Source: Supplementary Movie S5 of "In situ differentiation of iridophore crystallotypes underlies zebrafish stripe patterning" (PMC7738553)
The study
The authors ask how iridophores, the light-reflecting pigment cells of zebrafish skin, come to occupy the dark stripes and light interstripes of the developing adult pattern. In interstripes these cells are densely packed; in stripes they are sparse and stellate ("loose"). They use time-lapse imaging, fate mapping, crystal analysis and RNA sequencing.

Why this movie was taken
It is one of several close-ups cut from larger tiled recordings of the flank to follow individual cells, here within the stripe. The fish carry membrane-targeted mCherry driven by pnp4a regulatory elements, marking iridophores as they differentiate. Pigment cells were imaged ex vivo in their tissue on a spinning-disk microscope. Single greyscale panel; contrast appears inverted (label dark on a light background), as in a still image in the paper. Blue arrowheads are added by the authors to point out cells. The methods give one frame every 5 min for 15 h unless otherwise noted, which fits the 181 frames. The exact fish stage, orientation and scale are not stated for this clip.

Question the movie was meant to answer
What do individual pnp4a-labelled cells in the stripe do over time, in number, shape and position?

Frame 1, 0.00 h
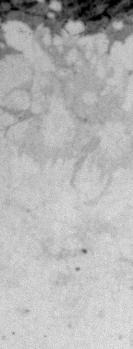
Zebrafish skin colour comes from a mosaic of pigment cells: black melanophores, yellow-orange xanthophores and iridophores, which stack guanine crystals into reflecting platelets. Iridophores pack densely in light interstripes and lie sparse and stellate among the melanophores of dark stripes. Adult iridophores derive from neural crest progenitors. Pnp4a acts in purine metabolism, which supplies guanine for the crystals, so the pnp4a-driven membrane mCherry rises as a cell takes on iridophore fate and also outlines its shape. The open question is how stripe cells arise: dense interstripe cells could loosen and migrate in, or progenitors could differentiate and divide within the stripe. Following individual cells can help separate these routes.

At the start, reporter expression is steeply uneven. Strongly labelled, closely apposed membranes form a band along one end of the field, probably the interstripe edge, with rounded unlabelled gaps at its margin. Beyond it the tissue is only weakly labelled: one slender cell extends a long thin process, and a few faint branching processes lie nearer the band. These may be early iridophores with little reporter, although melanophores with low pnp4a expression could also look this way. Farther into the stripe almost no cell is clearly outlined; the compact spots there could be debris. One frame cannot show where any of these cells came from.

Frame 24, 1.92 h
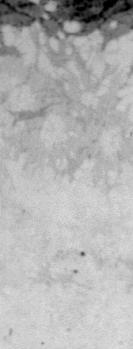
Weakly labelled cells on the stripe side are remodelling their processes within tens of minutes, while the dense band largely holds its position. One cell near the band starts as thin branches. By about 0.7 h it has a thicker, more strongly labelled body, and it then stays in roughly the same place as an elongated cell with short, shifting arms. Its darkening could mean more reporter, but a cell drawing its membrane together, or moving into focus, would look the same. The slender cell noted earlier keeps its place at the edge of the faint, ragged-edged sheet: its stripe-directed process thickens and shortens, and by 1.92 h its outline is blurred against the sheet, although its oblique core can still be followed. This is probably actin-driven protrusion and retraction, with cells probing their surroundings.

Deeper in the stripe, very faint processes change shape around the two persistent spots, so weakly labelled cells may be there, though their identity is unclear. I see no division, and no cell detaching from the band and entering the stripe; two hours is too short to exclude either route.

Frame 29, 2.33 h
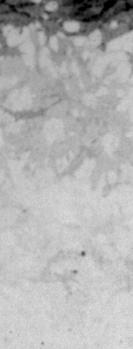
Weakly labelled cells in and beside the stripe keep reaching into the surrounding tissue while their bodies stay nearly in place, so this looks like exploration rather than migration. The elongated cell near the dense band draws its short arms out into longer, thinner ones on both sides, and the arm angled toward the band lengthens most steadily. At the ragged edge of the faint sheet, the slender cell present from the start becomes distinct again by about 2.0 h as a thick, oblique body that branches at its band-side end. Nearby, a thinner process pushes toward the stripe over the next 20 minutes and ends in a small swelling, perhaps a protrusive tip.

Deeper in the stripe, the faint processes around the two fixed spots resolve into a curved, branched outline, with a new short branch pointing away from the band. This strengthens the case for a weakly labelled cell there, although a shift in focus could also sharpen it. Its faint reporter fits an early iridophore but does not exclude a melanophore. The dense band only reshapes small spurs at its margin; no cell visibly leaves it or divides.

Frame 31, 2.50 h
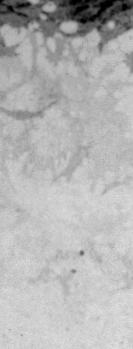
Weakly labelled cells keep reshaping their arms within ten minutes without relocating, which still favours local exploration over migration. At the ragged edge of the faint sheet, the slender cell stays distinct and its stripe-facing end now splits into two short prongs, while fine branches splay from its opposite end. This is probably actin-driven branching. The thinner neighbouring process has lost its terminal swelling and tapers to a point, so the swelling was transient and not a sustained leading tip.

The elongated cell near the band keeps its curved body, but its band-directed arm no longer lengthens. Around the two fixed spots, the branch pointing away from the band looks thicker while the rest of the outline fades, so focus may contribute.

All structures blur together at 2.42 h and settle slightly sideways, which explains much of the labelled patch newly exposed at the field edge near the band. I see no division or cell leaving the band.

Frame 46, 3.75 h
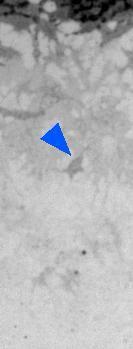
The arrowed cell at the stripe-facing edge of the faint sheet, the slender cell present since the first frame, is pulling its extensions into a compact body without travelling far. Its long, forked form at 2.50 h shortens by about 2.9 h, then widens at the base. By 3.75 h it is a more strongly labelled, angular body with short pointed corners and one thin trailing arm toward the band. Actomyosin contraction probably gathers its membrane, which alone would concentrate the label; rising pnp4a reporter or a focus shift could add to this. Retraction could also precede division, but the cell is not round and has not split.

Its neighbours keep exploring: fine parallel processes reach into the stripe and then fade, and the elongated cell withdraws its band-directed arm. Deeper in the stripe, the branched outline gathers into two labelled domains, one beside the lower spot and one farther from it, each with its own short arms and at most a faint strand between them. They may be two neighbouring cells or two lobes of one. Near the band, long thin strands sharpen by 3.3 h, then look beaded and broken. No cell visibly leaves the band.

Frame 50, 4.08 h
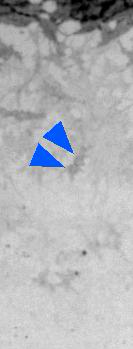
The arrowed cell most likely divides here, at the stripe-facing edge of the faint sheet, so the retraction seen up to 3.75 h was probably mitotic rounding. By 3.83 h it has lost its corners and become a smooth oval with a darker rim, as expected when cortical actomyosin tension rounds a cell and its membrane is seen edge-on. It stays oval at 3.92 h, although the authors already mark it with two arrowheads. At 4.00 h it is two touching lobes, one toward the band and one toward the stripe. By 4.08 h both lobes are fainter and ragged with short projections, consistent with daughters re-adhering and spreading.

No chromosome marker confirms mitosis, and the boundary between the daughters is indistinct, but this rapid rounding, splitting and respreading is hard to explain by exploration alone, and the movie's legend also identifies a division. The parent has sat at this edge since recording began, so a weakly labelled cell can add to cell number locally. In other time-lapse work, iridophores in stripe regions divided about ten times as often as those in interstripes (PMC6161917). The deeper labelled domains only rearrange their arms.

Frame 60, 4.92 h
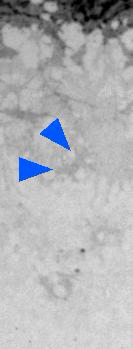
The two putative daughters flatten and begin to separate, which supports division over a brief change of shape. Up to about 4.3 h they remain a ragged patch. From then to 4.75 h the patch pales and spreads, with short branches reaching toward the stripe. By 4.92 h the stripe-side daughter lies as a faint, branched streak parallel to the sheet edge, and its sister is barely distinguishable nearer the band. Re-adhesion and actin-driven spreading probably thin the membrane label over a larger area, so the paling need not mean that pnp4a expression has dropped. The authors' arrowheads now point to more separate places, but the cells have moved only slightly and their shared boundary is unclear.

The two deeper domains stand apart as two arms of a V by 4.58–4.75 h, then reach toward each other at their stripeward ends. By 4.92 h a thin strand joins them around a pale rounded space, perhaps an unlabelled neighbour. Beyond the upper spot, another faint outline surrounds a second pale space, so more than one weakly labelled cell probably lies here. Rounded gaps sharpen at the band's margin, possibly through focus; no cell visibly leaves it.

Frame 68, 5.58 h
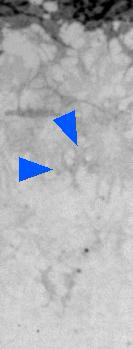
The two putative daughters are regrowing arms near the division site, as expected when cells re-adhere and resume exploring after mitosis. Their shared faint patch stays ragged until about 5.33 h, then resolves by 5.58 h into thin branches, the longest pointing into the stripe. The authors' band-side arrowhead shifts at 5.58 h, suggesting that the sisters are still separating, but I cannot assign each branch to one of them. Neither has moved far, so the division adds cells locally without visible migration.

The two deeper domains open from a nearly closed loop into a V by 5.17–5.33 h and extend short spikes from the apex, away from the band. By 5.58 h the strand at the apex is so thin that the two look almost separate. Their contact around the pale space is therefore changeable, as with neighbouring cells that touch through their arms, although two lobes of one cell could look alike. Neither domain rounds, so I see no sign of a division here.

The elongated cell near the band holds its place, with small band-facing spurs. Finer strands nearer the band sharpen at 5.58 h, partly through focus; no cell leaves the band.

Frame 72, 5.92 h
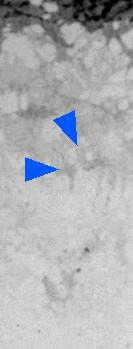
The stripe-side putative daughter is gathering its thin branches into a small body, as a cell does when it re-establishes its shape after division. From about 5.75 h its membrane label collects beside the arrowhead, its side arms splay briefly at 5.83 h, and by 5.92 h one short arm points into the stripe. A second ragged patch becomes distinct beside it, at about the same distance from the band. It could be the sister, but the band-side arrowhead does not point clearly to it, so I leave it unassigned.

The elongated cell near the band shortens and thickens as its long, thin end withdraws, probably by actomyosin contraction. The arrowed cell retracted similarly before dividing, but this one has not rounded.

The two deeper domains are joined in a continuous U from 5.67 to 5.83 h, and by 5.92 h the linking strand is shorter and fainter than either domain. A thin strand of this kind could be one cell's bridge or two neighbours' touching arms, so cell number here stays open. Strands near the band blur, probably through focus; no cell visibly leaves it.

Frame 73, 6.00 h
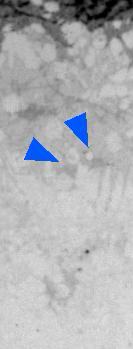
The authors' band-side arrowhead now points toward the second ragged patch, so the cell I left unassigned at 5.92 h is probably the sister. If so, the two daughters lie side by side at about the same distance from the band, separated by a short gap, and neither has moved far. The stripe-side daughter keeps its small body, but its stripe-directed arm is shorter and fainter.

Pale rounded profiles with faint rims appear between and beside the daughters, and similar ones sharpen near the band. Such a widespread change within five minutes is more likely a focus shift than new cells. They are perhaps unlabelled neighbours among which the daughters' thin membranes are squeezed, and the focus shift may also explain the fainter arm.

The two deeper domains remain linked by a thin strand and cup a pale rounded space, with a thin branch pointing away from the band. This does not show whether they are one cell or two touching ones. I see no new division, and no cell leaves the band.

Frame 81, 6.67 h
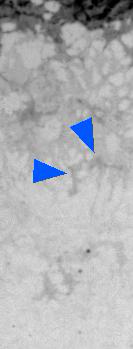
The stripe-side daughter is rebuilding a polarised shape: its compact body gives way to one main process aimed into the stripe. From 6.08 to 6.42 h its body is a small, broad patch with a thin arm curving around a pale space. By 6.58 h that arm is thicker, and by 6.67 h most of the visible label lies in a slender streak toward the stripe, with the authors' arrowhead moved to follow it. This is probably actin-driven extension with the body drawn in behind. The shift is small, so it could begin migration or be another exploratory reach. Its sister spreads instead, becoming a clearer branched patch by 6.58 h, with a thin arm along the sheet edge.

The two deeper domains nearly enclose a pale space by 6.42 h, then the loop opens and their link thins, so arms around this space meet and part repeatedly. A faint arched process running beyond the upper spot is clear by 6.25–6.42 h and still present at 6.67 h; it probably belongs to another weakly labelled cell. The elongated cell near the band becomes more diffuse. I see no new division or cell leaving the band.

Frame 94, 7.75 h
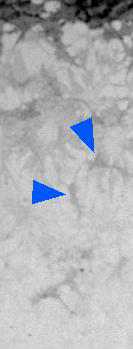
The stripe-side daughter now moves its whole body deeper into the stripe, so the reach at 6.67 h probably began a short migration and was not just another probe. At 6.92–7.00 h thin arms still span the gap to its sister; they are gone by 7.25 h, so the cell appears to let go of its sister as it leaves. Its streak advances between 6.83 and 7.17 h, nearly pauses while it branches into a small angular body, then moves again by 7.75 h. It ends about half its own stretched length farther from the band, with an arm ahead and a thin process trailing behind. Its sister, the band and the remaining deep spot hold position, so tissue drift cannot explain this. Protrusion, adhesion and rear retraction probably drive the stepwise movement.

The sister stays at the sheet edge as a small body with a long sideways arm, so the two probable daughters now behave differently and the gap between them widens.

The two deeper domains stand clearly apart at 6.83–7.00 h, each branched around its own centre, then meet again by about 7.4–7.75 h in a joined, many-armed outline. This fits two neighbouring cells better than one, and either could be an early loose iridophore or a melanophore. I see no new division or cell leaving the band.

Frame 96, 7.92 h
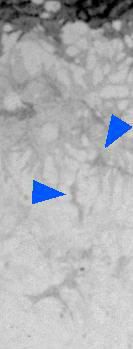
The stripe-side daughter reaches farther into the stripe while its body stays put, the same extend-then-pause pattern by which it arrived here. Its leading arm lengthens a little over these ten minutes, mostly by 7.92 h, and its front half becomes kinked and thicker, while a thin process toward the band persists behind it. Protrusion at the front is probably outpacing release at the rear, so the cell is stretched between two attachments; whether the body follows will show if this is another migratory step.

The sister has not moved: the authors' arrowhead swings to its other side, but the cell still lies at the sheet edge, now a slightly broader patch with short branches and a fainter sideways arm.

The two deeper domains stay in contact. The farther one thins and extends one arm to a forked tip and bows another into a longer arc, so it explores without relocating, while the one beside the spot changes little. I see no division or cell leaving the band.

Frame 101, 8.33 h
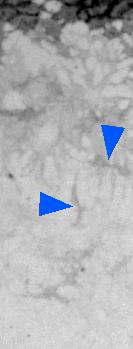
The stripe-side daughter follows its reach with its body, answering the question left at 7.92 h: this is another, smaller migratory step. The front barely advances, but from 8.08 h the thicker part of the streak shifts toward it. By 8.33 h a long thin process trails toward the band and the front ends in short prongs. Actomyosin pulling probably draws the body forward while the rear stays attached.

The sister remains at the sheet edge, where its patch spreads slightly along the edge into its sideways arm by 8.33 h; it still does not enter the stripe.

The farther deep domain retracts its long arched arm steadily from 8.00 h, and its link with the domain beside the spot thins around a pale space. Neither rounds, so this looks like another remodelling cycle rather than division. The elongated cell near the band keeps its label and position. No cell visibly leaves the band.

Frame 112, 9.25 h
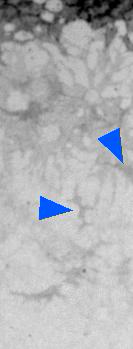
The two probable daughters swap behaviour: the sister now migrates while the stripe-side daughter stops and becomes stellate. The sister's trailing end condenses to a compact, dark knob by 8.50 h, which is drawn after its sideways arm through 9.08 h, so by 9.25 h the cell has slid along the sheet edge and partly left the field. Rear retraction probably drives this, and the path runs along the stripe margin, not deeper into the stripe.

The stripe-side daughter thickens, then sprouts short side arms from 8.67 h; one lengthens and forks by 9.08 h. By 9.25 h it is a thin, multi-armed cell in nearly the same place, its polarised front and rear replaced by exploration in several directions. That resembles a loose iridophore, though shape alone does not prove maturation.

The two deep domains now come apart, which favours two neighbouring cells: the farther one pulls in its branches around the pale space and becomes a smooth elongated cell, the link between them fades by about 9.2 h, and the neighbour by the spot remains a diffuse patch. No rounding or division is visible.

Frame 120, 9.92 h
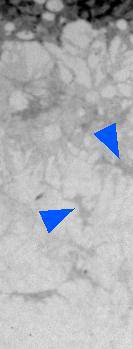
The stripe-side daughter stays put and gathers its thin arms into a thicker, angular body, so its multi-armed form is changeable and not yet a settled loose-iridophore shape. Its centre fills out by about 9.5 h, a side arm persists to 9.83 h, and by 9.92 h its arms are shorter and blunter. Actomyosin contraction probably draws the membrane inward; it has not rounded for division. The sister's slide along the stripe margin also stalls, and it sends short prongs back into the field.

The deeper cells support the two-cell reading. The elongated one reaches toward its neighbour by the spot and appears to touch it at 9.58–9.67 h, then withdraws and stretches slender in the opposite direction. The neighbour condenses from a diffuse patch into a distinct stellate cell. Contact repulsion, known to space some other pigment cells, could explain this, but one encounter cannot show it.

The elongated cell near the band frays into fine parallel processes. I see no division and no cell leaving the band.

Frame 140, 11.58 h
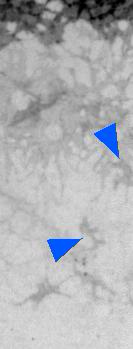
The stripe-side daughter migrates again, ending about half its stretched length deeper in the stripe, so its pause at 9.92 h was temporary. It first reshapes in place, and by 10.75–11.00 h its arms merge into a thick streak aligned with the direction of travel. As the body shifts stripeward from about 11.0 h, a long, thin process trails behind it toward strands hanging from the sheet edge near its sister; by 11.58 h this has gone and the cell is angular and branched again. Polarised actomyosin flow probably alternates with multidirectional probing, and the thread may be a rear attachment giving way. Its sister only broadens at the field edge, so both daughters remain visible but keep diverging.

The deeper elongated cell contracts by 10.50 h, reaches again toward its neighbour by 10.75–11.00 h, then becomes stellate by 11.58 h, with little net movement. The arms come close but a narrow gap remains through most of this time, so this approach says little about contact repulsion. The neighbour extends and then shortens a long arm.

The elongated cell near the band regathers its frayed processes into a spindle. I see no division or cell leaving the band.

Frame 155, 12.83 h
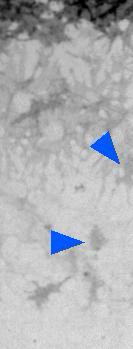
The stripe-side daughter pauses after its advance and draws its branches into a compact body, shifting only slightly sideways. Its angular form at 11.58–11.83 h becomes a small patch with short spikes by 12.17–12.42 h, then a broad, nearly armless body by 12.83 h. Actomyosin contraction probably gathers its membrane. It could be preparing to divide, but it lacks the crisp, dark rim seen before the earlier division and has not split. The sister stays at the field edge and sends thin processes stripeward.

The deeper cells appear joined by a thin, arched process from about 11.7 to 12.6 h, much longer than their brief touch near 9.6 h, which weakens the contact-repulsion idea. The neighbour then withdraws its long side arm and becomes a compact, elongated cell by 12.67 h, while the stellate cell keeps an arm reaching toward it.

Small labelled specks appear at changing places, one with a thin tail at 12.42 h; these may be membrane fragments, perhaps carried by motile cells. No cell visibly leaves the band.

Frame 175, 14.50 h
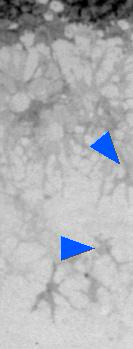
The stripe-side daughter leaves its compact state by re-extending arms, not by dividing, so its contraction at 12.83 h was another remodelling phase. Its edge turns ragged by 13.08 h and branches by 13.42 h. Arms then replace one another as the body edges slightly deeper into the stripe and sideways, leaving a small multi-armed cell at 14.50 h. Its sister stays at the field edge, probing stripeward with thin processes.

The deeper stellate cell changes most. It contracts at 13.08 h, then extends a long tail away from the band while keeping its arm toward the neighbour. From 13.67 h its body shifts a fraction of a body length bandward and toward that neighbour. By 14.50 h slender arms radiate from a small, well-labelled centre, one reaching toward the band. Traction along attached arms probably pulls the body. This resembles a loose iridophore, though melanophore identity is not excluded.

The neighbour stays in place. The elongated cell near the band shortens into a patch; no cell visibly leaves the band.

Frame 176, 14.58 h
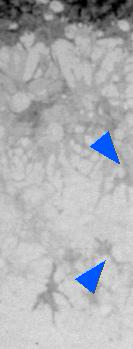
The stripe-side daughter keeps probing without relocating. Over five minutes it gathers into a slightly broader body with short prongs pointing back toward the band, while its sideways arm fades. This is probably the same actin-driven turnover of arms, and it shows no rounding or splitting. Its sister stays at the field edge.

The deeper stellate cell holds its radiating shape and its band-directed arm. The arm toward its neighbour looks shorter and more curved, perhaps an early retraction, but one frame cannot establish that. The authors' moved arrowhead now covers most of the neighbour, so I cannot judge that contact. It also uncovers a diffuse labelled patch between the daughter and the stellate cell. The patch was probably hidden before, so it is not evidence of a new cell, and its identity is unclear.

Pale rounded profiles near the band sharpen together, more likely through focus than cell movement. No cell visibly leaves the band.

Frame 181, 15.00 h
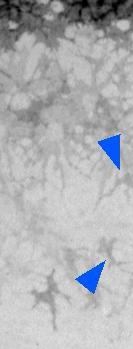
The labelled stripe cells are still remodelling as the recording ends. The sister, still at the field edge, thickens and extends the thin process it already had, so by 14.83 h a clear tapered arm angles into the stripe while its body stays put. The stripe-side daughter broadens into an angular, pronged body and sends a long, thin arm sideways by 14.92–15.00 h.

The deeper stellate cell becomes more elongated: its side arms shorten to blunt stubs by 14.83–14.92 h while its tail away from the band lengthens slightly. Actin-driven extension at the poles, with contraction of the side arms, probably drives this. Its summed label has about doubled since 4.2 h, more than its area has grown, so contraction alone does not explain why it is now so distinct. The diffuse patch beside the daughter now shows angular branches, so it is probably another weakly labelled cell.

Over 15 hours, this clip shows one probable local division of a cell present at the stripe-facing sheet edge from the start. One daughter ended about two of its stretched lengths deeper, the other stayed at the margin, and no cell visibly entered from the band. That favours local addition here, but cannot settle where the parent cell came from before the recording or whether its daughters mature as loose iridophores.

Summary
Iridophores arise from neural crest progenitors and stack guanine crystals into reflecting platelets. Pnp4a-driven membrane mCherry marks cells taking on this fate. It is strong in a dense band, probably the interstripe edge, and weak in the few cells beyond it. At the start those cells extended and withdrew arms with little travel. One slender cell, at the stripe-facing edge of a faint sheet from the first frame, pulled in its arms by 3.75 h, rounded at 3.83–3.92 h, became two lobes at 4.00 h and was spreading again by 4.08 h, most likely a division. Both probable daughters regrew arms. One let go of its sister at about 7.1 h and moved into the stripe in steps, mainly at 6.67–8.33 h and 10.75–11.58 h, alternating between a polarised streak and a multi-armed or compact form. It ended about two of its stretched lengths deeper. Its sister slid along the stripe margin from about 8.5 h and stayed there. Deeper in the stripe, two labelled domains, probably neighbouring cells, repeatedly met and parted; by 15.00 h one was clearly stellate and well labelled. Actin protrusion and actomyosin contraction probably drive these changes.

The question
The movie answers this partly. Number: one labelled cell at the stripe edge probably became two (3.75–4.92 h), though without a chromosome marker; the movie's legend also calls it a division. In other time-lapse work, stripe-region iridophores divided about ten times as often as interstripe ones (PMC6161917). Shape: cells switched among slender, compact and stellate forms, so a loose outline is not fixed (6.67, 9.92 and 15.00 h). Position: one daughter moved deeper in short steps while its sister stayed along the margin, and deep cells shifted little. I saw no cell leave the dense band and enter the stripe, which favours local addition in this clip. It leaves open where the parent came from before recording, what happens outside this small field, and whether these weakly labelled cells mature as iridophores or include melanophores.

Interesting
First, the two probable daughters diverged: one entered the stripe, the other followed its margin. This could reflect local cues or inherited differences. I am fairly sure of the paths but not the cause, since this is one pair. Tracking many sister pairs with nuclear and lineage labels would test it.

Second, the deeper stellate cell gained label without visible arrival from the band: its summed signal about doubled between 4.2 and 15.00 h, more than its area grew, while the dense band did not brighten. It may be differentiating in place. Contraction alone is unlikely, but confidence is moderate because focus or overlap with other cells could contribute. Total reporter per cell measured in three-dimensional stacks, with melanophore markers and later crystal imaging, would test this.

Third, the deep neighbours seemed to touch repeatedly: thin strands linked them for much of 4.9–9.0 h, a brief touch near 9.6 h ended in withdrawal, and contact returned from about 11.7 to 12.6 h. Contact may help space cells, with no fixed repulsion. Confidence is low, because overlapping arms can mimic contact and before 9 h two lobes of one cell are not excluded. Two-colour mosaic labelling and ablating one neighbour would test it.

